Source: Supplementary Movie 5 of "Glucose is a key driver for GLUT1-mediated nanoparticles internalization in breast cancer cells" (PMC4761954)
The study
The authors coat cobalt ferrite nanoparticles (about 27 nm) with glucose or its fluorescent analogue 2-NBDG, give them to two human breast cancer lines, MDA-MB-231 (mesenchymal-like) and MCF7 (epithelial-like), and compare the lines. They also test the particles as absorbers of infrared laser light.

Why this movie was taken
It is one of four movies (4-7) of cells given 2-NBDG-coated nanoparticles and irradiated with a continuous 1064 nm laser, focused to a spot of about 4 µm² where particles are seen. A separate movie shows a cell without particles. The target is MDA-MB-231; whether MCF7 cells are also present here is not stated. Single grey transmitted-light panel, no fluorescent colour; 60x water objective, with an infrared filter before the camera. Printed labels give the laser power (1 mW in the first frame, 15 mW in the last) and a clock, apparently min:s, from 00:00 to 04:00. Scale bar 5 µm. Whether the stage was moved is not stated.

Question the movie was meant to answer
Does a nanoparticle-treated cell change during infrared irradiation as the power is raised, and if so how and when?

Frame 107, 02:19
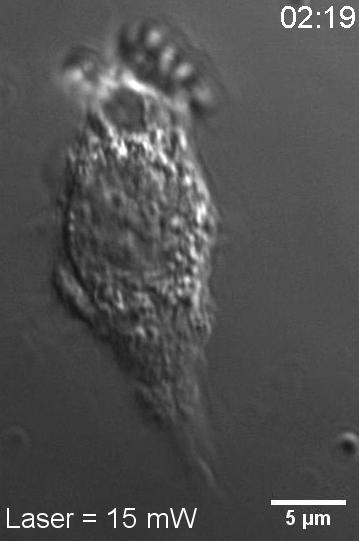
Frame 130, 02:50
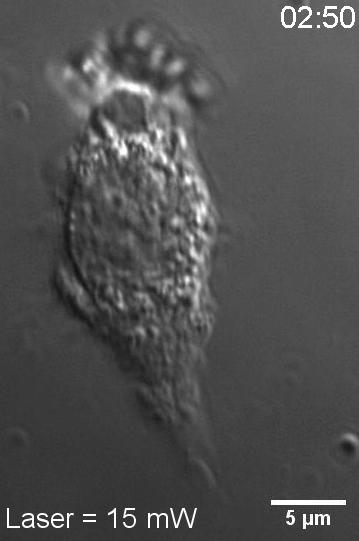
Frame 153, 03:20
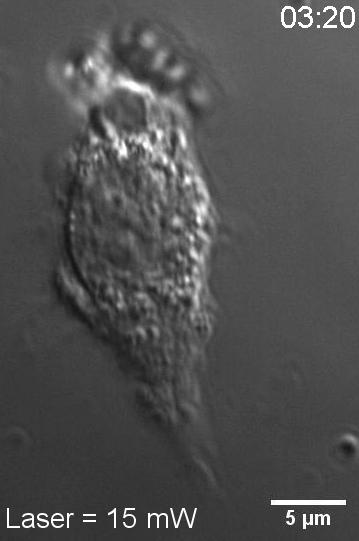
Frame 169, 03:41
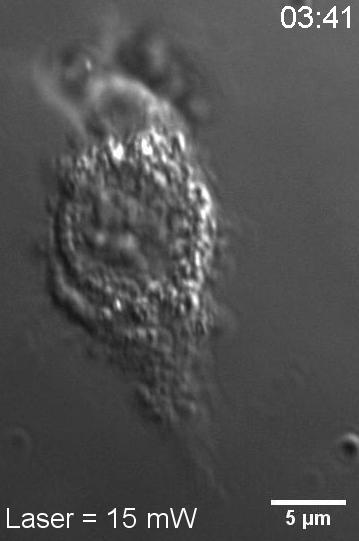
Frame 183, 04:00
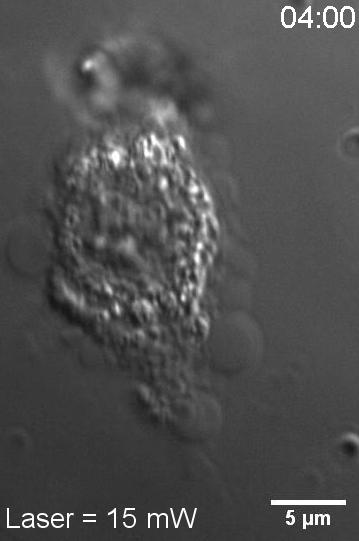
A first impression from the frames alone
After a lull at constant 15 mW, the whole cell starts to change within about a second, nearly three minutes after the power step. Seen: from about 02:50 to 03:31 the cell is almost still. From 03:32 the pocket border, granular body, flanks and tail base change together, with no visible wave from the treated end, and the change continues for about ten seconds while the substrate speck stays quiet. Known: heat around a micrometre-scale focus settles in milliseconds, so direct heating does not explain a delay of minutes. Inference: accumulated damage may have crossed a cell-wide threshold, such as calcium entry, ATP loss, ion leak or cortical failure. The first step may include a small focus shift.

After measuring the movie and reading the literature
Late whole-cell collapse, sudden start is doubtful
One laser-heated, nanoparticle-loaded cancer cell whose body had looked almost still for 40 seconds then changed all over and blebbed, but the apparent one-second start falls on the same frame as a small drop in background brightness, so its suddenness may partly come from the recording.

First, what could not be tested. This is one cell, with no raw time stamps, laser log, temperature or reporter, and the one-frame start appears in neither of the two readable sister movies. Cause and mechanism are therefore open.

What is seen is a cell lit at its particle-rich end that changes little for about 40 seconds and then deteriorates. The body was near the noise floor from frame 121 to 161, although the treated end kept fluctuating. From frame 162 the body changes at roughly three to five times that level through frame 178, and pale blebs appear from about frame 169. Substrate marks stay steady: the speck correlates at 0.94-0.99 and a defocused ring keeps its amplitude. Focus drift therefore does not produce the event. All bands of the body and upper tail start together in frame 162, and texture still differs after rigid alignment. So the lull and the whole-cell change are confirmed.

The suddenness is less secure. In that same frame background far from the cell falls in all four patches tested, the only such frame among 149, and it does not recover. A failing cell would not be expected to darken distant background. A dropped interval, or a touch of the lamp or instrument, would. Repeated or blended frames occur in the other movies, so editing or resampling exists in this set.

Several results speak against that reading. Extrapolating the collapse backwards needs only 0.5-2 missing frames. The speck did not move. The common sideways shift at frame 162, which I first took as a mark of a cut, recurs at frames 174 and 177 without a background step, so it may be the cell's own motion. The background step is under 1% of the signal. I put a recording discontinuity at about 55% and a truly abrupt start at 35-40%.

Movie 6 speeds up over several frames, Movie 4 weakly and gradually, and Movie 7 cannot be read. The single particle-free cell in Movie 8 showed no collapse over its steady stretch. Late deterioration is thus seen in three of three readable particle movies, at different speeds; that it is caused by heat is the authors' inference and mine.

A delay before heat injury is known: bulk-heated cancer cells need a time-delay term. The source says response depends on irradiation time and lists contraction, bubbles and death. Fig. 7 does not show this cell, and Supplementary Fig. 8 was unavailable. What remains new is one doubtful frame.

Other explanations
1. Genuine abrupt whole-cell failure within about 1.3 s: about 35-40%. For: all body bands start together; texture changes after rigid alignment; change continues over 20 s and ends in blebs; similar shifts recur later. Against: distant background drops in the same frame; 0 of 2 readable sister movies start this way. Calcium, ATP, ion leak and cortex are all untested.
2. Focus or stage shift explaining the whole event: under 5%. Speck, ring pattern and ring amplitude unchanged. A small touch in frame 162 only is not excluded; frames 32-33 after the filter change show common shifts of -1.38 and +0.78, with the speck moving about a third to a half as far.
3. Unlabelled power or laser-position change at 162: about 10%, overlapping with the touch above. No power record beyond the label; the 5 to 15 mW label change gave no such background step.
4. Spontaneous change unrelated to particles or laser: about 10%. Against: Movie 8 stayed stable, but it is 1 cell with a different power history.

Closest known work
Nearest opened: PMC9913239 (passages): pancreatic cancer lines and a fibroblast line heated in bulk at 42.5-50 °C; an Arrhenius injury model with a temperature-dependent time delay fits best. Same: a delay before injury at constant heat. Differs: population viability at 24 h, not the shape of one locally heated cell. PMC4761954 (source, passages and Fig. 7): same movies and event class, dependence on irradiation time stated, no kinetics. PMC11501863 (passages): 1064 nm heating with gold nanorods and intracellular thermometry; no single-cell onset time in the passages read. PMC6351522 (passages): single-cell photothermal killing with magnetic nanoparticles by pulsed nanobubbles; different regime. PMC7817837 (search summary only): calcium in expanding blebs. Left as new: only the claimed one-frame, whole-cell start in one cell, which is the confounded part.

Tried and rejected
Whole-event focus or stage drift: rejected. Sideways shift as a specific mark of a cut: my first draft relied on it; rejected now, since frames 174 and 177 show it without a background step. Debris decorrelation as a clock for missing time: uninformative (flat to lag 80). Gap length from background drift (53-79 frames): unreliable, because texture extrapolation gives 0.5-2 frames. Single-frame ring shift: too noisy (up to 0.4 px; averaged -0.18). One shift script failed and was rerun. Searches found no paper on abrupt single-cell onset after a lull at constant laser power; limited word search, so not proof of absence.

